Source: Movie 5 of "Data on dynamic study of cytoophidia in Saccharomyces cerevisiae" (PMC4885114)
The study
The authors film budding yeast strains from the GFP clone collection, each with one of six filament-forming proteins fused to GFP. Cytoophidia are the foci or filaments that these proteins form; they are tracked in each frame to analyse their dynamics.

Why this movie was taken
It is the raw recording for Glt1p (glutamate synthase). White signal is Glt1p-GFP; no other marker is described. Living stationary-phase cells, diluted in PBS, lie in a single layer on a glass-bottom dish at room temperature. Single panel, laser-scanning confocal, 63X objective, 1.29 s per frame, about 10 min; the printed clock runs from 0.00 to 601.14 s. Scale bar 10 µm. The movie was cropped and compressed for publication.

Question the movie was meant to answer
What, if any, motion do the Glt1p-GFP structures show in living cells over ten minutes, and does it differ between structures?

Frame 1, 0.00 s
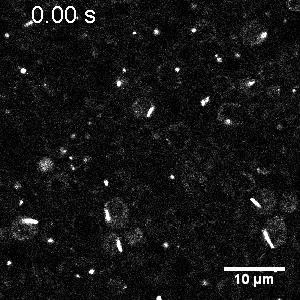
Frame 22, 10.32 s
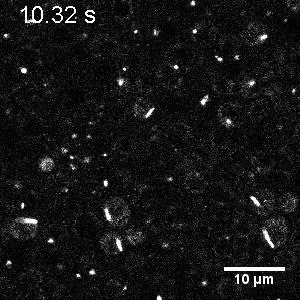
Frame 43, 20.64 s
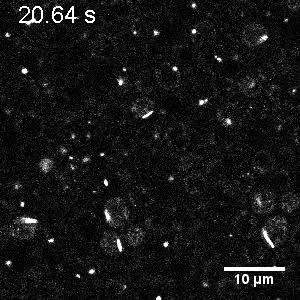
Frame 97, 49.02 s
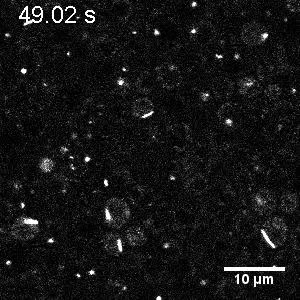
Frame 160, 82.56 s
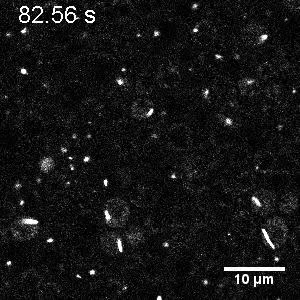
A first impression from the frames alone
The lobed assembly goes almost once around an unvisited centre, then turns back. Seen: the notes treat its moves as separate drifts, but put in order they form a nearly closed loop. It starts at the lower right of a region about 2 µm wide. It moves to the upper right by about 50-117 s, the upper left by 187-206 s and the lower left by about 232 s, and is back near the lower right by 257-275 s. Summed between these stations, the path is roughly 6 µm. Later it backtracks along the lower side (308-393 s) and climbs the right side again (445-601 s). In the sampled frames it rarely if ever sits in the middle; the nearest approach is around 308 s, when it is dim. Inference: it may slide in a thin rim around an excluded body such as the vacuole, or its cell may roll about the optical axis. Either would explain runs that look directed over 20-40 s without a motor. Swings of the small lobe can be compared with the orbital angle: a rolling cell predicts equal angles. No cell outline is visible here, so the excluded body is a guess.

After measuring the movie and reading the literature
Enzyme clump circles a hollow cell centre
In one starved yeast cell, a single clump of the enzyme glutamate synthase drifted about one and a third times around a ring in ten minutes without being seen to cross the middle, most simply because a large vacuole fills the centre, although no vacuole marker was used to check this.

No vacuole dye, wall mark or z-stack accompanies this movie, so the body that the clump circles, and what moves it, are inferred. What is seen is one structure in one cell.

I tracked the lobed Glt1p-GFP clump through all 467 unique frames. Its path is a ring: radius 1.01 µm, spread 0.14 µm, with 0 of 359 bright frames inside half the radius. Synthetic central spots are recovered at amplitude 120 and mostly at 80, but often missed at 60 or less. The centre is thus empty of a bright clump; a dim passage above or below the focal slice could escape.

The first reader's circuit is there. The 'turning back' is only an 80° reversal at about 275-316 s, after which the same counter-clockwise sense resumes: range 510°, net about 1.3 turns. The later part, from 440 s, is dim and less secure.

Averaging over time shows a faint cell ring, weak for this cell, with a dark core; most cells in the field look alike. Starved yeast enlarge their vacuoles and lose cytoplasmic space, so a thin shell around a vacuole is the natural reading. Unobstructed diffusion rarely or never gives such a hole. My shell model can, but not comfortably: with a thicker slice it matches the spread in only 0.5% of runs, and its dimensions were set by hand. Elsewhere, 5 of 8 structures in three other movies keep outside 0.6 of their fitted radius, and 3 do not. All were chosen by eye. Whether full circuits recur is untested.

Cell rolling about the viewing axis is unlikely: the small lobe leads, trails, then leads again (209 usable frames). The first flip occurs while the clump is blurred, and rolling about other axes is untested.

Is it driven? The angular exponent rises to 1.33 and random-sign tests give p 0.0008-0.04. Yet this was the most mobile structure, picked afterwards; simulated passive motion reaches 510° in 1-9% of shell runs and 28-37% of ball runs; and a neighbouring rod went the other way. One track cannot establish a bias. I favour passive motion along a confined rim.

The source paper does not describe the loop in text, figures or supplement. Its companion already reports motile, cortical, sub-diffusive Glt1p filaments. What is left as new is one traced circuit: a vivid case of a known kind. A vacuole dye, a wall mark and angular statistics from many unselected cells would decide.

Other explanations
1. Whole-cell rolling about the optical axis (about 5%). Test run: lobe direction against orbital angle, 209 usable frames of 467. Rolling predicts a constant offset; the lobe is at about +100° (0-41 s), about -120 to -145° (about 45-215 s), then about +100° (230-440 s) (by eye). Against this test: the first flip happens while the clump is dim and blurred, and the offset is steady within each phase. Rolling about other axes is untested; the outline-by-epoch test was too noisy.
2. Driven or biased motion, or flow (about 15%). For: angular exponent 1.07 (1-19 s) rising to 1.33 (13-103 s); random-sign p 0.0008-0.04; ring-diffusion range p about 0.01 with the higher D, and 0 of 5,000 runs with the lower D. Against: most mobile structure, chosen afterwards; p weakens with block length; shell runs reach 510° in 0.9-9.5% and ball runs in 28-37%; the rod at (143,108) went the other way, net -177°; 80° reversal; 2D exponent only 0.96.
3. Unobstructed diffusion (under 2%): fails on gap and spread, though it reproduces the angular range.
4. Focus alone hides central passages (about 10%): spots below amplitude about 60 would often be missed; dim frames still lie near 0.8 µm.
5. Drift, splices, repeated frames: rejected.

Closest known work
Nearest: PMC4920916 (opened). Same lab, same kind of Glt1p movie: motile, cortical, sub-diffusive on average (0.61), some filaments highly dynamic. Left as new: one traced circuit with an empty centre, its angular range, and the lobe flip; the passages read contain none of these.
PMC4885114 (opened): the source; no angular analysis.
PMC4811765 (opened): starvation raises the vacuole-to-cell volume ratio from 0.25 to 0.40 and cuts cytoplasmic space by about 30%; concerns mRNPs and chromatin.
PMC12934586 (opened): Ura7 localises to the vacuole; a different enzyme, no orbiting in the passages read.
PMC6221361 (opened): Asn filaments; no motion in the passages found.
PMC6220823 (opened): cytoophidium movement in HeLa cells.
PMC9927365 (search result only): single spherical vacuole in stationary phase.
PMC2928026: not available.

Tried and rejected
Drift, duplicates, splices. Disc and ball diffusion, for the gap. Planar cell rolling. Shared flow, by an opposite-handed neighbour. Outline-by-epoch maps: too noisy and contaminated near the masked spot to use. First injection test: cluttered background, replaced in a check. Top-left rod circle fit: failed, not used.

